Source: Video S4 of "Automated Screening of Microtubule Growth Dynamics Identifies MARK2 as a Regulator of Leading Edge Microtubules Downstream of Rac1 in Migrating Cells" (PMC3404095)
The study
The authors use RNAi and automated tracking of growing microtubule ends in human U2-OS osteosarcoma cells to look for proteins that act on microtubules downstream of the GTPase Rac1. One protein they follow up is the kinase MARK2, which they also test in cells migrating at the edge of a wound.

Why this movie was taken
It is the scratch-wound assay. Confluent U2-OS monolayers were scratched with a razor blade 48 h after siRNA transfection, left to recover for 2 h, then filmed by phase contrast with a 20x objective; there is no fluorescent marker. Left panel: non-targeting control siRNA pool. Right panel: siRNA pool against MARK2. The cell-free wound area is to the left of the cells in each panel. The printed clock is in h:min and runs from 00:00 to 20:00; 121 frames, so about 10 min apart. The caption counts time from scratching, but the 2 h recovery makes the exact zero unclear. Scale bar 50 µm.

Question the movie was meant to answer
Does depleting MARK2 change how cells at a wound edge migrate, in speed or in direction?

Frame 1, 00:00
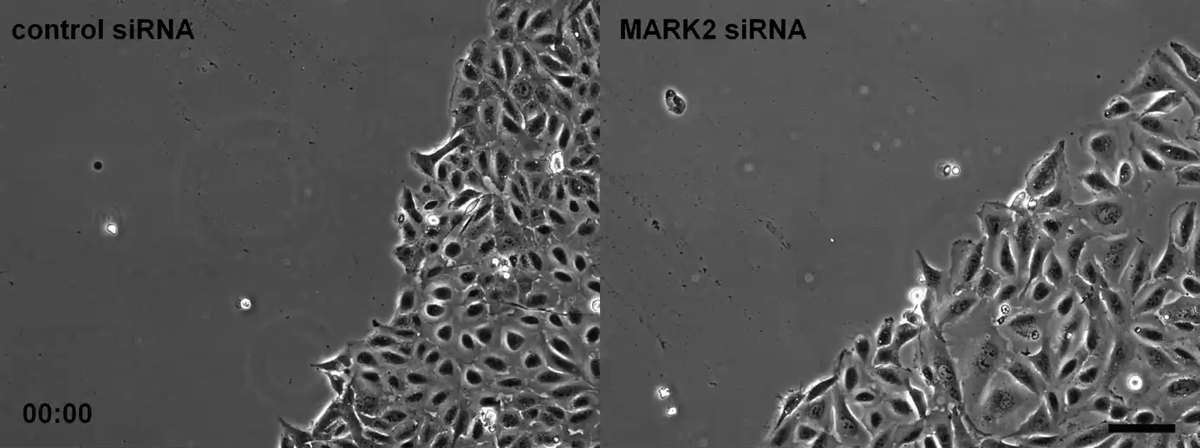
Two sheets of U2-OS cells have just lost their neighbours on one side and should be starting to turn into migrating fronts. In migrating cells generally, a free edge relieves contact inhibition. Rac1 then drives branched actin into a lamellipodium, adhesions grip the substrate, and microtubules growing toward the front help hold a direction. MARK2 (Par-1b) is known to phosphorylate microtubule-associated proteins such as tau and MAP4, loosening them from the lattice and making microtubules more dynamic. The test is whether cells lacking it advance more slowly, or still move but steer poorly. Phase contrast shows only the migratory outcome, not the microtubules.

For now, neither front has visibly invaded the wound. Control edge cells remain packed against their followers, and only a few extend tapered points or small ruffled margins into the open space; broad lamellipodia are scarce. The MARK2-depleted edge is similarly ragged, with a few pointed or spread cells. Its cells look larger and less tightly packed, with some gaps. This could reflect depletion over 48 h, but seeding density or transfection stress could do the same, and lower crowding could itself alter migration. Rounded, phase-bright cells in both sheets are probably mitotic, dying or scratch-damaged; one frame cannot distinguish these.

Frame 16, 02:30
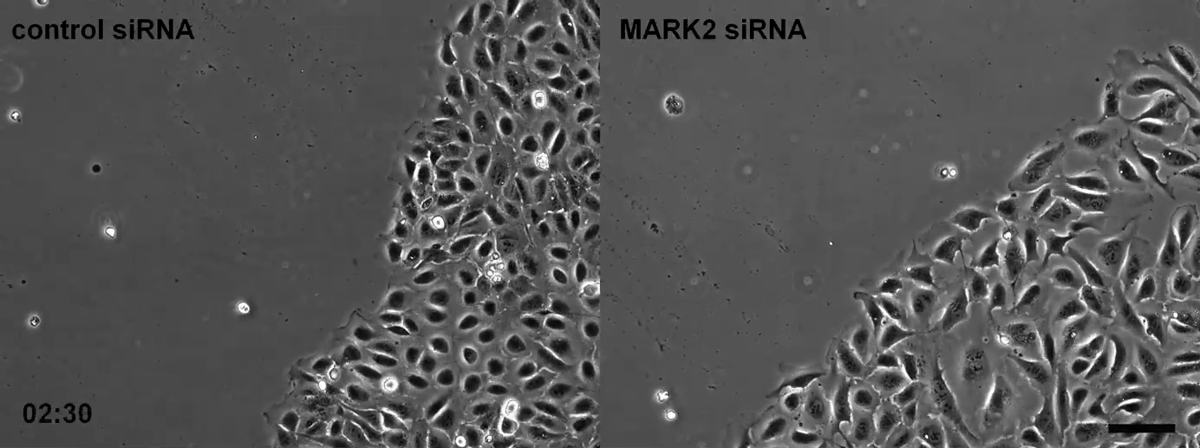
Both sheets are switching from recovering to migrating, but the gain is small so far: each front moves unevenly, by roughly a cell width or less, about 13 µm on average in both. Control edge cells have lost the spiky projections they had at the start. The upper edge and the lower bulge creep outward in close contact with their followers, while the middle of the edge moves much less, so the sheet is still crowded. At the MARK2-depleted edge, cells push thin lamellae into the wound and their bodies follow, so depletion has not blocked protrusion, presumably still Rac-driven and actin-based. Several of these cells lie along the edge rather than pointing outward. That could be early poor steering, but it is too soon to separate from the looser packing.

The earlier uncertainty about rounded cells is partly resolved: in the MARK2-depleted sheet, one split into two daughters that respread within about an hour, and others rounded up and divided later. Depletion at this level therefore does not block division, whether because some MARK2 remains or because division does not need it.

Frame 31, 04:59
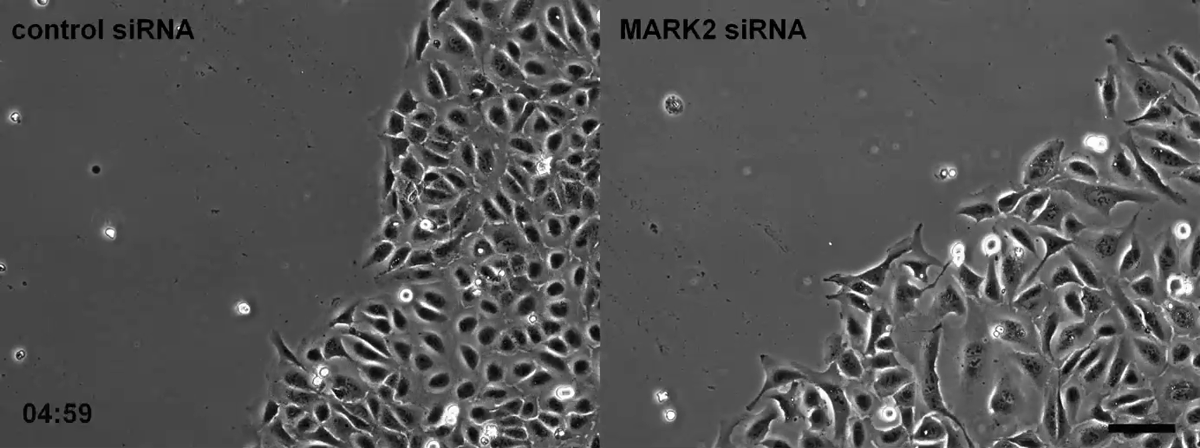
The two fronts begin to diverge. The most advanced parts of each gain roughly 20 µm in 2.5 h, but the control front moves along its whole length, about 17 µm on average, whereas the MARK2-depleted front averages only about 4 µm and its upper half hardly moves. In the control sheet, the middle of the edge, slowest before, now moves as pointed cells push into the wound with followers attached. Cells in the lower bulge lengthen, several aiming outward, so polarity is probably building slowly under crowding.

MARK2-depleted edge cells become more irregular, with drawn-out lamellae and several tapered points. One stretches mainly along the border, while others lower down reach into the wound. Competing protrusions or slow tail release could produce these shapes, and altered microtubule dynamics might contribute, but so could the looser packing. Protrusion clearly works, so the shortfall lies in turning it into advance; a steering defect remains unproven.

Division continues alongside migration. A control cell rounds up and splits within about 20 minutes, while another, in the notch above the lower bulge, rounds at about 04:00 and is still a ball an hour later. Several depleted cells round up near the end, one already two-lobed. Rounded edge cells temporarily stop contributing to advance.

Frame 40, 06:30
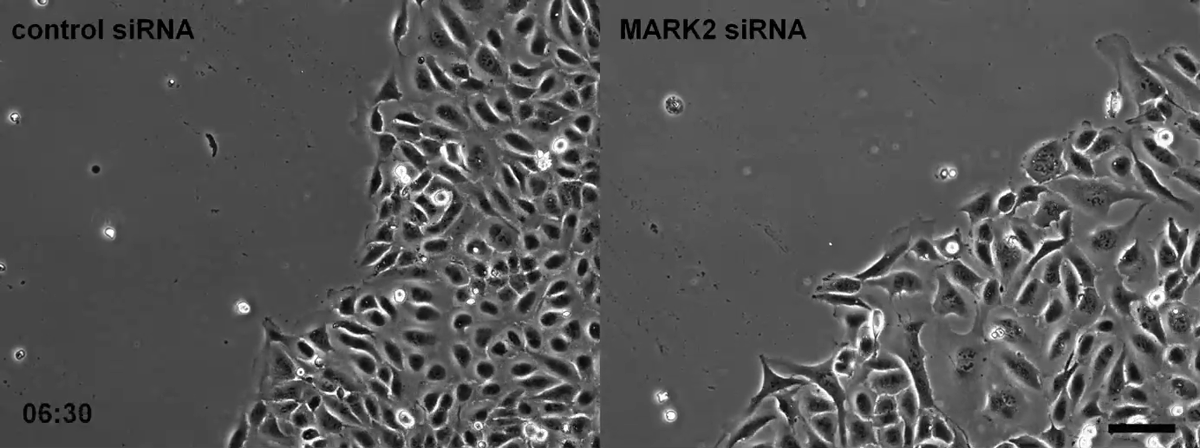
The difference in advance widens. The control front keeps creeping outward as a crowded sheet, gaining about 14 µm on average in 1.5 h and up to 25 µm along the lower bulge. The MARK2-depleted front gains only about 3 µm on average, and no stretch of it gains more than roughly 10 µm, so the gap now exceeds the variation along most of either edge.

The depleted cells are not inactive. A large, flat edge cell ruffles its margin yet stays put, its stretched neighbour along the border also hardly moves, and cells behind them reshape their lamellae. Protrusion is therefore poorly converted into displacement, perhaps through unstable polarity or slow adhesion release, though neither is visible here.

Mitosis again adds cells without adding reach. The two-lobed edge cell was indeed dividing: its daughters flattened within about 40 minutes, then stayed side by side at the border with small ruffles. Another depleted pair separates and respreads over a similar period, so cytokinesis and reattachment work. Rounding cells in the control sheet show that it is also proliferating, though the control cell in the notch has now stayed round for more than two hours, far longer than a normal division here.

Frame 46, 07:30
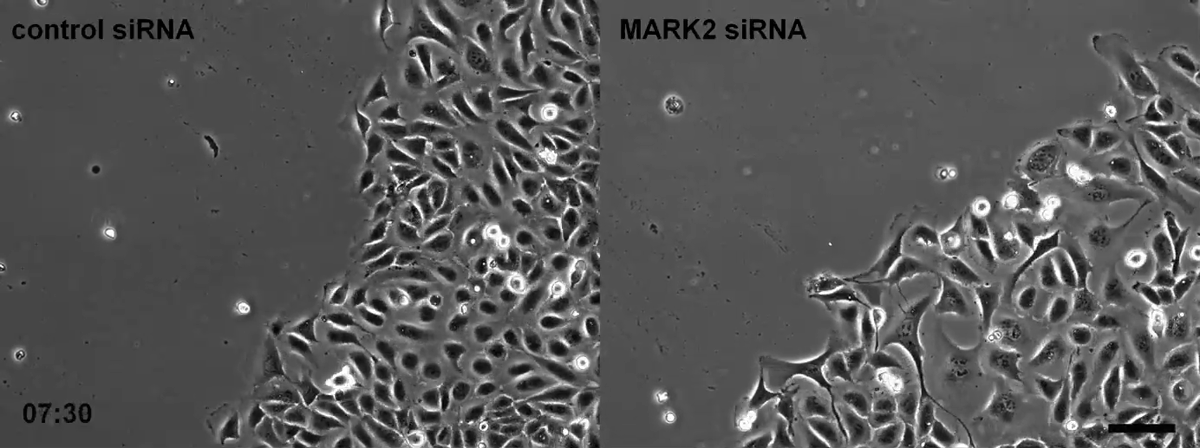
Migration and proliferation now compete at the MARK2-depleted edge. Several cells at or just behind its border round up, some from about 06:50-07:00, and at least three are two-lobed by 07:30. Mitotic cells normally dismantle most focal adhesions (PMC9106588), so each briefly loses traction, which could locally account for some of the slow advance. A flat control cell rounds at about 07:00 and divides by 07:30, a similar pace, giving no sign of mitotic delay after depletion. The one clearly prolonged rounding is in the control sheet: the cell in the notch respreads by about 06:50, apparently as one cell with a small bright remnant.

Between these divisions, depleted edge cells stretch into concave, branched shapes. One reaches along the border, others trail long, thin tails, and gaps open behind them, while the front gains only about 3 µm. Tails that persist as cell bodies pull away support poor rear release, perhaps through altered microtubule-adhesion coupling, though sparse packing also exposes such shapes.

Control cells stay compact and in contact, and their front gains about 6 µm, up to 10 µm in the middle. The hourly difference is small, but it runs the same way as before.

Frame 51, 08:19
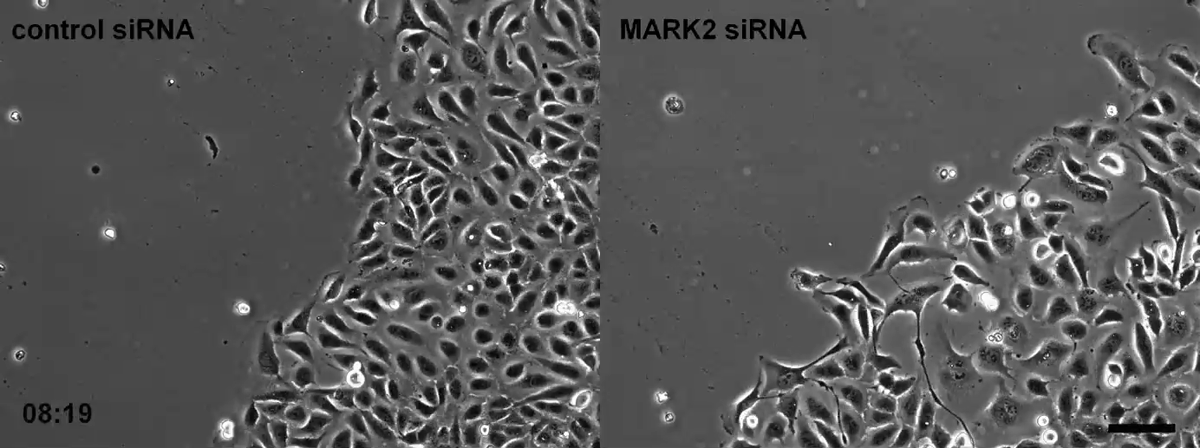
Division remains the fastest process in both sheets, and it now offers a comparison for the tail problem. A MARK2-depleted interphase cell behind the border, drawn out with a long tail, pulls it in and rounds within about 10-20 minutes, then is two-lobed by 08:00. Depleted cells can therefore strip their rear attachments when mitosis dismantles adhesions. By contrast, a branched neighbour near the edge shifts its body outward while its thin tail stays anchored far behind it throughout. Slow rear release, if real, thus probably reflects interphase adhesion turnover rather than an inability to retract; looser packing could still contribute.

Several other depleted cells divide, and their daughters are flattening within about 20-30 minutes.

Division also interrupts control migration: a leading cell in the lower bulge rounds by 08:00 and is two-lobed by 08:19, so lost traction is not specific to depletion.

The control front nevertheless gains about 6 µm on average, fairly evenly along the edge. The depleted front gains about 3 µm, almost all of it where pointed cells lead, so its advance is still the slower and the patchier.

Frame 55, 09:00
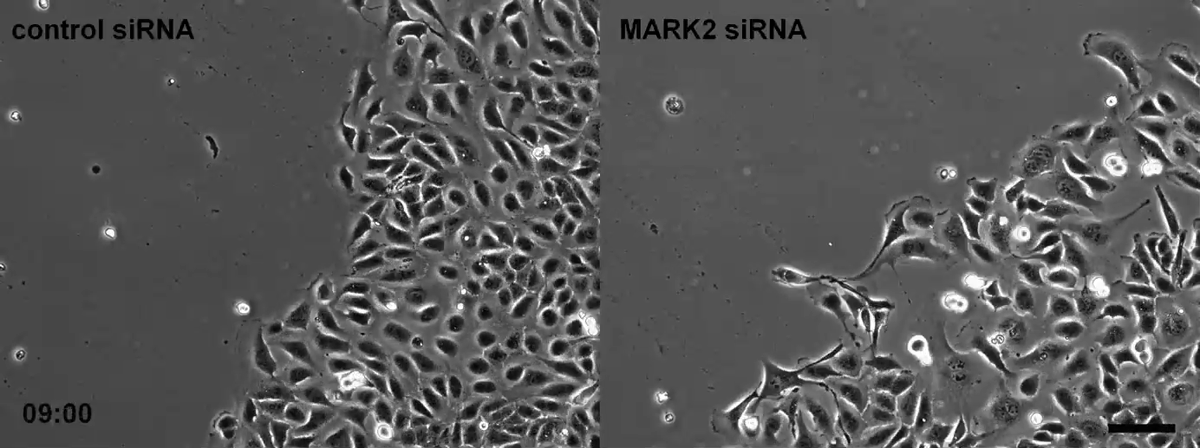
The MARK2-depleted cell whose thin tail had stayed anchored now lets go, apparently on entering mitosis. Its body rounds by 08:39 with the tail still attached; ten minutes later the cell is a ball, most of the tail is gone, and a short remnant lies behind it. By 09:00 even that has disappeared. This supports the earlier inference that its rear attachment was releasable and that any defect lies in interphase adhesion turnover. The contraction pulls the cell back some 40 µm toward the old tail and leaves a gap behind the border, so the lost traction costs it ground.

Two adjacent depleted cells, perhaps sisters, round together by 08:30 and are two-lobed by 08:49. Daughters from the division already under way at 08:19 are spreading again, so mitosis still looks normally paced.

A thin pointed depleted edge cell extends roughly 10 µm or more into the wound, carrying most of that front's average gain of about 5 µm. The control front gains about the same on average, most of it along the middle edge. Over these 40 minutes the fronts keep pace, but the depleted one does so through a single cell.

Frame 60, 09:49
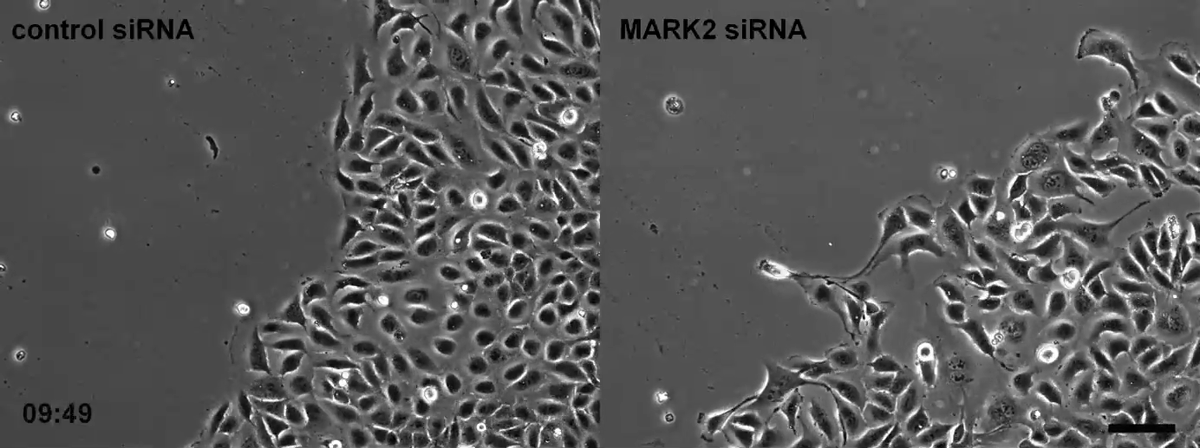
The MARK2-depleted sheet completes several divisions, and one allows mitosis to be timed. A cell behind the border rounds by 09:09, stays round until about 09:30, is two-lobed at 09:39 and begins flattening by 09:49. About 30 minutes from rounding to cleavage gives no hint of spindle arrest. The rounded cell beside the gap, probably the one that dropped its tail, divides by 09:30; one daughter is already elongating while the other stays round, so reattachment can be uneven. The adjacent pair's daughters have respread.

Another depleted interphase cell keeps its long tail fixed in place, lying obliquely back along the border, for the full 50 minutes. This again fits slow rear release outside mitosis, though one cell in a loose region proves little.

At the border, the depleted tip cell gains roughly 10 µm while becoming narrow and phase-bright, still tethered to followers by a thin strand. It is probably weakly spread or starting to round. Control edge cells stay packed and their front gains about 6 µm on average, up to 9 µm in the middle and lower parts, against about 3 µm for the depleted front. The tip cell's reach is therefore not shared by its sheet.

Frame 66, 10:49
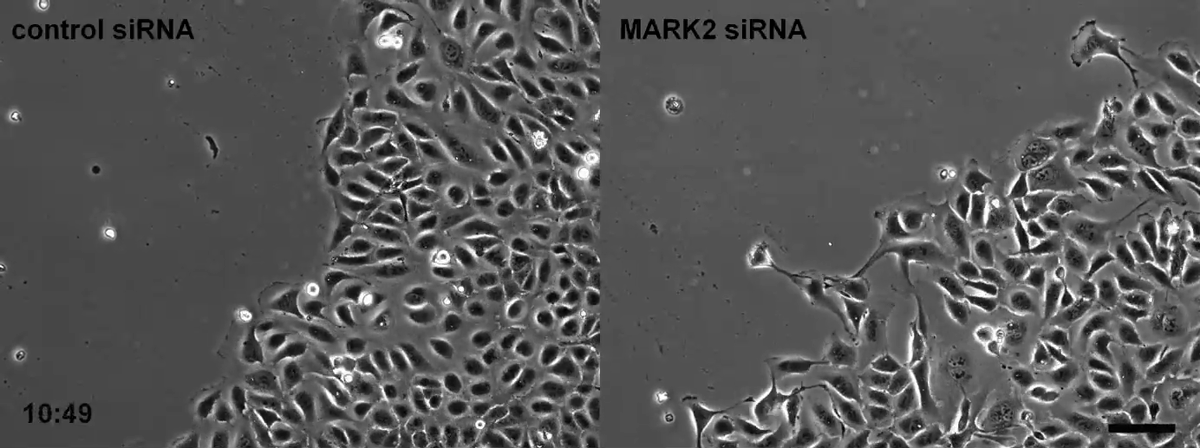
The MARK2-depleted tip cell is re-spreading rather than entering mitosis, settling the earlier uncertainty. Its bright, narrow body opens into a small fan and gains roughly 10 µm, while a thin strand still joins it to its followers. It can therefore rebuild a leading margin, but does not draw the followers along at the same pace. Lower down, another depleted edge cell spreads a broader fan and also gains 10-15 µm. The flat cell at the upper border becomes more concave and drawn out, with little net advance. Behind the front, a cell stretches into a long spindle across the gap, not directly toward the wound. These shapes fit slow interphase detachment or poor alignment, though open space alone could favour them.

The control front gains about 7 µm on average while staying packed, with the upper edge and lower bulge nearer 10 µm. The depleted front averages only 3-4 µm despite its two extending cells, so the control sheet is covering ground about twice as fast. Mitosis remains comparable: a depleted interphase cell rounds by 10:19 and is two-lobed by 10:39, while control cells divide and flatten within about 20-30 minutes.

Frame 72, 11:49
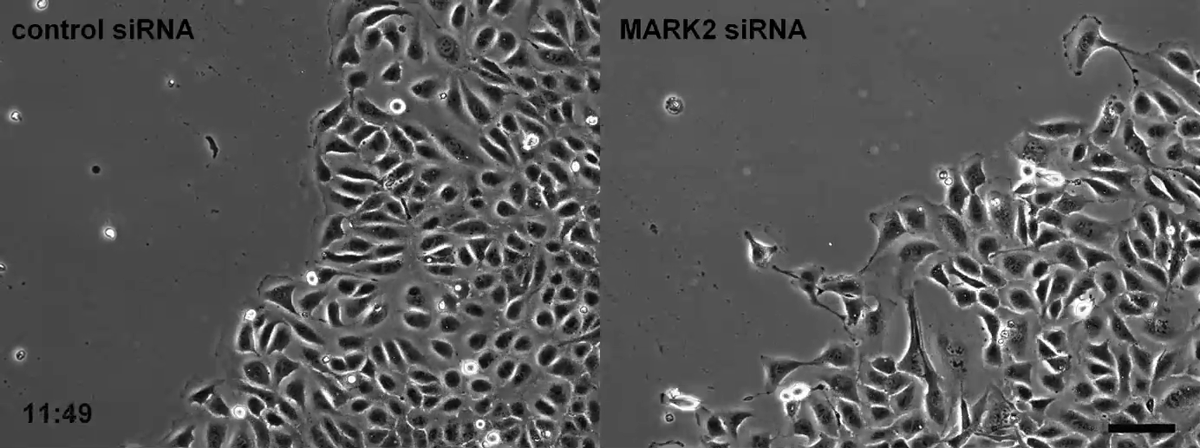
The MARK2-depleted tip cell breaks away from its followers but does not travel. By 11:00 it has drawn in its small fan, and a gap separates it from the strand, which remains behind as a follower's own wound-facing process. The tip cell balls up by 11:19, then puts out two tapered points and partly re-spreads by 11:30, without dividing and with almost no net advance. Losing its tether therefore does not set it moving; it is cycling between spreading and collapse, probably because new adhesions do not hold. The lower edge cell also loses its broad fan, turning narrow and bright from 11:30; it could be entering mitosis instead. Just behind the border, a broad flat cell contracts: its nuclear end becomes a ball by 11:39 while its long rear brightens and shortens, a rapid release that probably marks mitotic entry.

A depleted edge cell rounds by 11:00 and becomes two-lobed at 11:39, slightly slower than the earlier timing but no clear arrest.

Control cells along the middle edge lie lengthwise toward the wound, and the sheet gains about 7 µm, up to 10 µm in places, while staying in contact; the depleted front gains no more than about 3 µm. This supports steadier, better-aligned advance in the control, though crowding could also align the cells.

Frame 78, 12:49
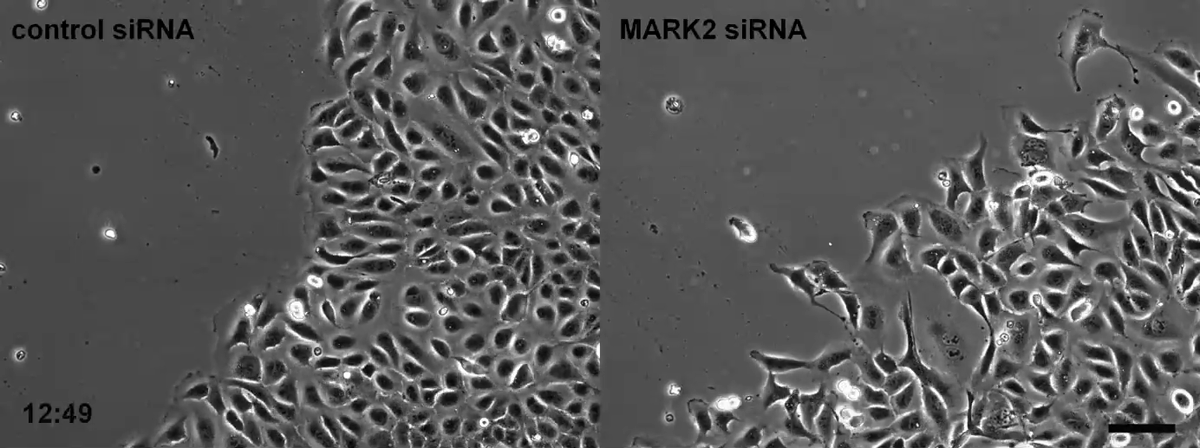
The MARK2-depleted tip cell briefly regains contact and then leaves again. Its rear margin spreads back to the follower's waiting process by about 12:09; the cell then narrows along the wound-facing direction, parts from the process by 12:39, and ten minutes later its bright body has shortened to an oval. Its body has moved about 15-20 µm outward, so depletion does not abolish rear release. Release coincides with loss of spreading, though, either from mitotic entry or failing substrate adhesion. The followers do not pursue it closely: their thin rear process stays anchored while their bodies shift only a few micrometres.

The lower edge cell in question at 11:49 was indeed entering mitosis. It is a ball by 12:00 and two-lobed by 12:30, having withdrawn some 25-30 µm toward the sheet, so division again costs ground. Control and depleted daughters both respread normally. One depleted cell is an exception: the ball that formed behind the border at 11:39 stays round all hour without cleaving, while its shrunken rear turns granular.

Control cells stay aligned and in contact, gaining about 4 µm on average and up to 8 µm in places. The contrast is therefore cohesive advance against dispersed, intermittent movement, although looser packing could also produce it.

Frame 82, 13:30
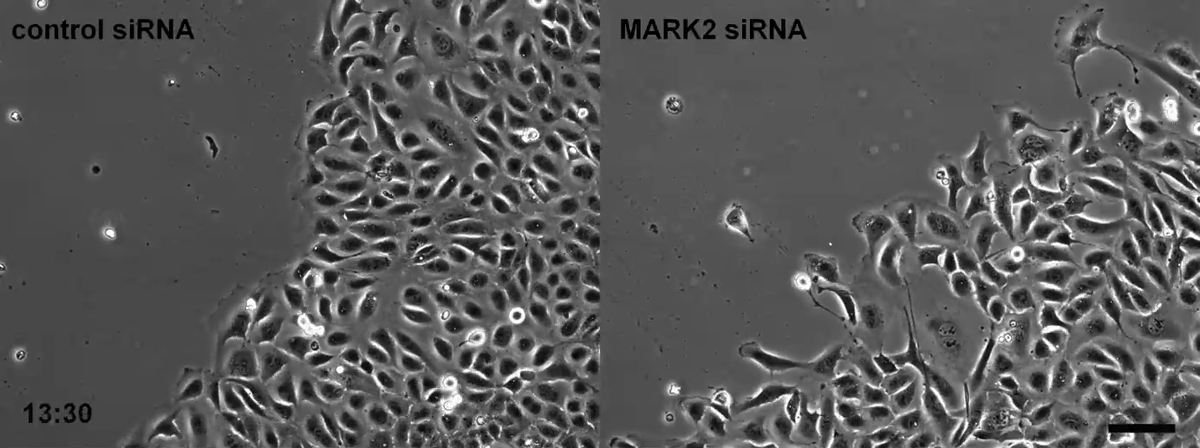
The detached MARK2-depleted cell is re-attaching and repolarising rather than dividing, so its loss of spreading at 12:49 was probably failed adhesion, not mitosis. Its bright oval body shrinks back into a small, darker cell by 13:09, and by 13:30 it has a fan facing the open wound and a tapered rear facing the sheet. It can therefore set up a front and a back without neighbours, yet its body gains only about 5-8 µm, so polarity has not yet become productive travel.

Its former followers lose ground: a long-anchored process reaching into the wound disappears as one of them rounds abruptly between 13:19 and 13:30, pulling that tip back some 20-25 µm. This is probably mitotic entry, though detachment is possible. Lower down, another depleted edge cell widens its tip and extends a few micrometres outward. The depleted cell that had been a ball since 11:39 flattens by 13:30, after about 90 minutes, apparently as one broad cell with a small remnant; failed cleavage or a contraction that was never mitotic would both fit.

The control front gains about 5 µm, most of it along the lower bulge, and stays cohesive, with divisions continuing in both sheets. The contrast this interval is mainly in persistence and cohesion.

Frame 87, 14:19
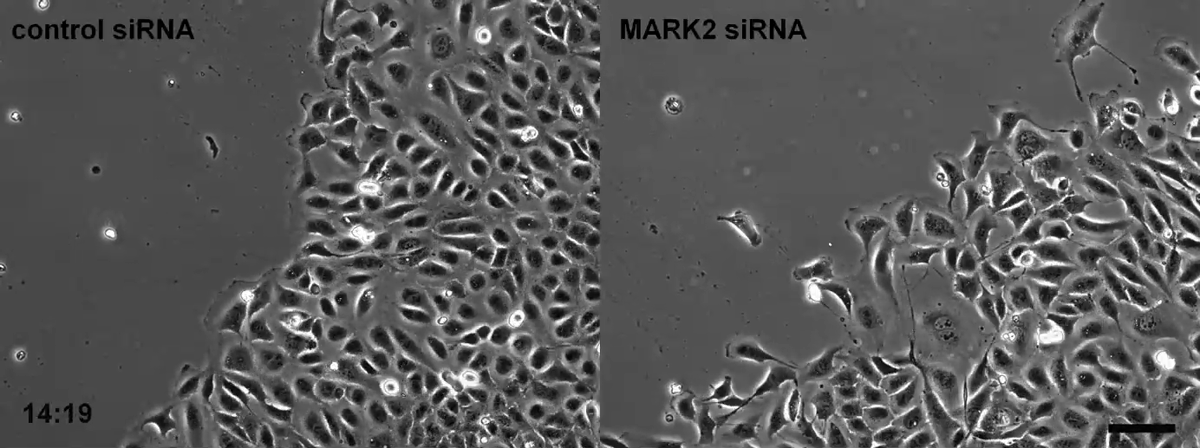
The MARK2-depleted sheet now shows one cell completing a full crawling step while others stall. A lower-edge cell, stretched between a wound-facing tip and its follower, extends about 10 µm and shortens its rear without rounding, parting from that follower. Interphase rear release is therefore possible after depletion; any defect is partial or variable. By contrast, the large uppermost edge cell keeps two thin tails planted for the full 50 minutes with almost no advance.

The detached cell does not build on its fan: from 13:49 it becomes narrow and slanted, with a tapered tip into the wound, and its body slips back about 6 µm. Its front-rear axis was evidently unstable, probably for want of lasting adhesion. The follower that rounded at 13:30 lengthens into a bright, apparently two-lobed shape around 14:09, supporting mitosis.

Two control cells behind the edge round by 13:49 and cleave by 14:09-14:19, and one leaves a gap, so gaps are not unique to depletion. The control front still gains about 5 µm on average, spread over its middle and lower parts, while apart from the crawling cell the depleted border hardly moves.

